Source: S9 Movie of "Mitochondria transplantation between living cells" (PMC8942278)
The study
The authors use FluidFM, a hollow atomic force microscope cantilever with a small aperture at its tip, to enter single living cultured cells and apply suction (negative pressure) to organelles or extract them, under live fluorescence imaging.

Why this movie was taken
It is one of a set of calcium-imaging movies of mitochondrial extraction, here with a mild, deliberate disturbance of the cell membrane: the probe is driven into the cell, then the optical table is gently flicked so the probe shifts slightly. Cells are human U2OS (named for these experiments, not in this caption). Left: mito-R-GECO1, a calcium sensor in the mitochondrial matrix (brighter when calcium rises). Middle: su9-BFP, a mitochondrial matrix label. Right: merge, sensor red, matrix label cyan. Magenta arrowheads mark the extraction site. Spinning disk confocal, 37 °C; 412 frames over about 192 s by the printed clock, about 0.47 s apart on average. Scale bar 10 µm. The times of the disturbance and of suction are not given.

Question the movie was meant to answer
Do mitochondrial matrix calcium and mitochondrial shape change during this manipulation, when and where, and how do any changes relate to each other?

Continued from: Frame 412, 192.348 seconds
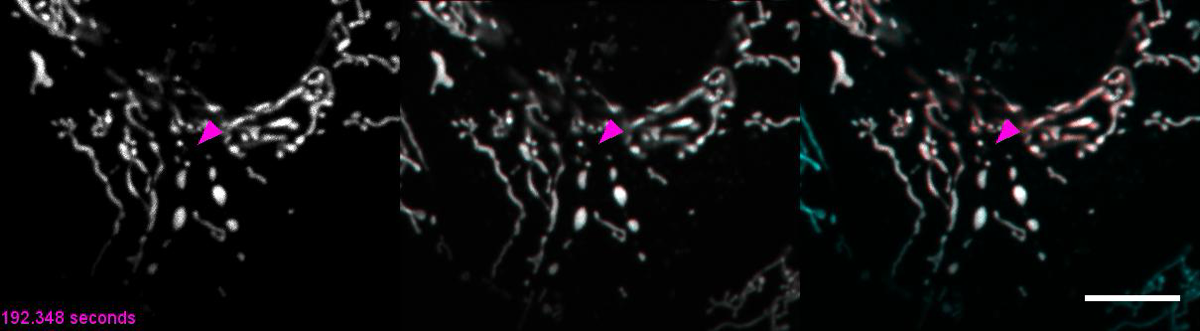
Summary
The mitochondria of this U2OS cell first absorbed a large calcium load, and only much later did a few near the probe lose their shape. They began tubular with dim mito-R-GECO1. Between 11.7 and 14.0 seconds the mitochondria at the site were displaced abruptly, probably by the probe. From about 15 seconds a diffuse sensor signal rose, then matrix calcium climbed beside the site (half loaded at about 17 seconds), along neighbouring tubules by 23 and in distant mitochondria by about 35 to 57. Calcium probably leaked through the disturbed membrane and entered through the uniporter, which MICU proteins keep closed at resting calcium (PMC7434445). The diffuse signal over the nucleus peaked near 19 seconds, fell to a third by 57 and was gone by about 100, while peripheral mitochondria began losing sensor signal from about 40 to 60. One tubule probably divided at 84 to 85 seconds. After a local mechanical shift at about 101 seconds, the tubule on the far side of the site pearled (103.5 to 110). A second, much smaller diffuse rise began at about 116.5 seconds, as the middle tubule pearled (116.5 to 121), and cleared by 145. The pearls persisted to 192 seconds.

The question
The movie answers this partly. When and where are clear: matrix calcium rises from the probe outward without a matching su9-BFP rise (16.8, 19.7, 23.4, 37.0 and 57.6 seconds). Major shape change comes some 90 seconds later, in two tubules ending near the probe (105.8 and 121 seconds). Many loaded mitochondria stay tubular throughout, so high matrix calcium was not sufficient for pearling here. Companion movies show it is not necessary either: without membrane disruption, and with EGTA, tubules at the probe pearl with no cell-wide sensor rise. After a cruder rupture, by contrast, mitochondria round up throughout the cell within about half a minute of loading. Mechanical pull is therefore the best explanation for these local pearls, but the cause of each event here is unresolved, because the times of flick and suction are unknown, near-site signal saturates and small diffuse rises fall below the display floor. No extraction is visible.

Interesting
1. The two tubules pearled under different calcium conditions: the first with no detectable new rise, the second within about a second of a small cell-wide one. The timing is clear; a shared cause, renewed membrane disturbance at the probe, is a guess. Recording probe position and suction with a cytosolic calcium sensor, with and without EGTA, would separate leak from pull.

2. The slender hooked mitochondrion between the two chains loaded calcium yet did not pearl, and the pearls did not recover in over a minute, although pearling is often reversible (PMC13627768). Individual attachment may decide which tubules collapse, and broken necks why they stay so; both are guesses. An outer-membrane label with photoactivated matrix GFP would test neck continuity; imaging microtubules during pulling would test attachment.

3. The far-side tubule extended and retracted a thin process three times while calcium-loaded (about 28 to 37, 46 to 57 and 60 to 73 seconds), much like one the middle tubule made before calcium rose. KIF5B drives such tubulation in other cells (PMC7478960), so motors probably kept working, although Miro-dependent arrest at high calcium is known elsewhere. I am sure of the motion, less of the motor. Nocodazole, kinesin-1 inhibition and a cytosolic calcium sensor would test this.

